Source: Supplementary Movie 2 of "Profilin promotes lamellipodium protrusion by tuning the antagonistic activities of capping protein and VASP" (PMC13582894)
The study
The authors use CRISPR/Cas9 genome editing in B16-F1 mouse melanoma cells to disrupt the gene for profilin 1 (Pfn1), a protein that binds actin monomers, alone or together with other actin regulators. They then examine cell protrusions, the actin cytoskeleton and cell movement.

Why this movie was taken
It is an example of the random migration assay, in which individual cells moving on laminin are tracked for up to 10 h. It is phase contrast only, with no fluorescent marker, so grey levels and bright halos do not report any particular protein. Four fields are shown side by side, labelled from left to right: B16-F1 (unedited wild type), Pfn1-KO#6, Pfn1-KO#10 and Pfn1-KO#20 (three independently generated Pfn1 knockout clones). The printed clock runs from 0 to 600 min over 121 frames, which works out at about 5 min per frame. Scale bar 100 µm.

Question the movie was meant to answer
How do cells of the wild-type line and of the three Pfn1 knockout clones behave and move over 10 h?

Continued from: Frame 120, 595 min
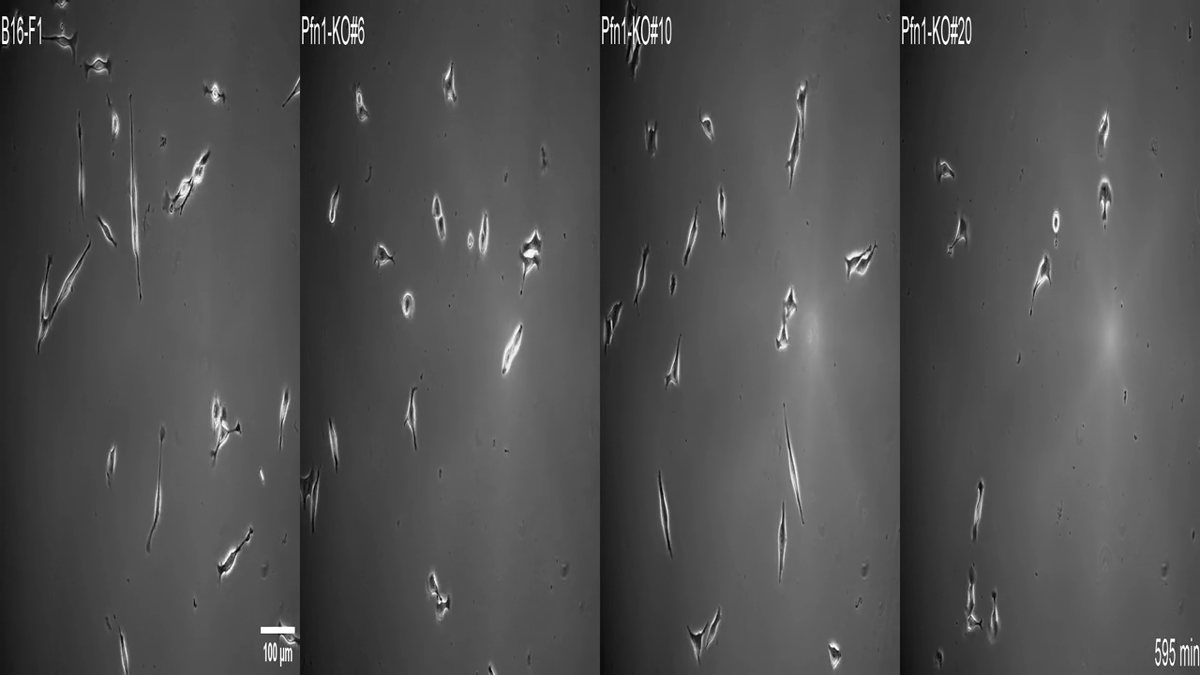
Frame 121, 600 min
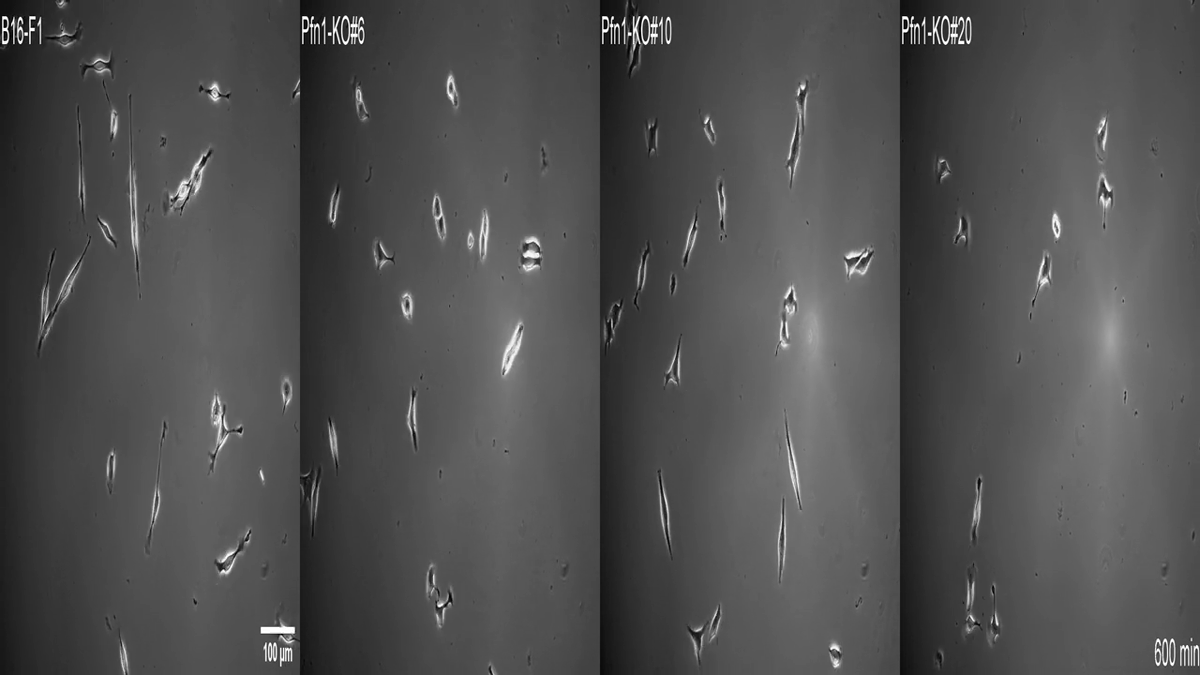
Tail retraction is the fast step in this last 5 min, and cells manage it with or without Pfn1. A wild-type spindle near the right edge of its field pulls most of its long rear process into a compact, teardrop-shaped body that shifts only slightly away from the tail. In #6, two sister cells lying against each other also simplify: the lower one loses a long beaded process, and the pair becomes two parallel spindles. Rear adhesions probably gave way under myosin tension, so contractile retraction does not strictly need Pfn1; any defect more plausibly lies in front extension or its coupling to travel.

These #6 cells are not dividing here; they have been two bodies since their own division at about 160 min, and the bright band between them is the halo where they abut. The newly rounded #20 cell has become oval with two dark spots, which may be the start of anaphase, but no furrow is visible yet. Most other cells, including the elongated #10 pair, barely change, as expected for one 5-min step.

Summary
Melanoma cells crawl by assembling actin at the front, gripping laminin through integrins, and contracting and releasing the rear. All four populations start attached and mostly spread (0 min). Wild-type cells repeatedly rebuild polarity: one moves its sheet to the opposite side within about 40 min (by 75 min), and another reverses at 395–410 min. Their rears often lag into long tails, which retract (275–295 min) or tear (435–445 min), probably where adhesion outlasts contraction. Contacts form and break without a fixed outcome.

Pfn1 knockout cells also elongate, change shape and crawl, but usually relocate less. The elongated #10 pair scarcely moves from 370 to 600 min, although a #6 spindle advances about 85 µm late and #20 cells move nearly as much as wild type. Two small, compact #20 bodies that glide at about 5 µm/min (by 60 min; about 180–230 min) are probably fragments or loosely attached and say little about crawling. Cells divide in all four fields, so Pfn1 loss does not block every cytokinesis. Rounding has another outcome too: some wild-type and #20 cells round and respread without dividing. Other actin-monomer supply, perhaps including profilin 2, presumably sustains the knockouts.

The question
The movie answers partly. Wild-type cells more often extend long tails and move 100 µm or more, while most knockout cells adjust shape or move locally. Rough tracking gives median net displacements over one hour of about 29 µm for wild type and about 15, 13 and 25 µm for #6, #10 and #20. The difference is therefore graded: clear in #6 and #10, not separable from wild type in #20, and some wild-type cells stay put. The clearest contrast is between the rearranged wild-type field at 0, 145, 370 and 600 min and the nearly fixed #10 pair at 370, 520 and 600 min. Pfn1 is not required for migration, but its loss probably makes it less efficient. One field per line, frequent divisions, overlapping cells and the squeezed image limit these numbers, and phase contrast cannot reveal the actin defect.

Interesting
First, two #10 cells become spindles of about 75–125 µm yet stay put. Adhesion or polarity may be uncoupled from transport. I am fairly sure of the behaviour but unsure that Pfn1 loss causes it, since a wild-type spindle also held its place from about 95 to 450 min before dividing. Pfn1 re-expression, including actin- or polyproline-binding mutants, with labelled actin and paxillin, would test this.

Second, wild-type tail tips remain as isolated bodies (by 75 min; 435–445 min). They may be torn adhesive membrane, and knockouts may leave fewer because they travel less. Tearing is likely; the genotype difference is a guess. Membrane and paxillin labels, counts per distance travelled, and calpain or myosin inhibition could separate these.

Third, a #6 cell furrows at 440–460 min, is one round body from about 470 min, and respreads from about 570 min within one outline holding two dark bodies. Its furrow may have regressed: Pfn1-null RPE1 cells failed cytokinesis in 3 of 42 mitoses, with less actin in the furrow (PMC9813376). Tightly overlapping daughters remain possible, since other #6 sisters also stay together for hours, so confidence is moderate to low. Imaging labelled chromatin and membrane and counting binucleate cells, with rescue, would decide.

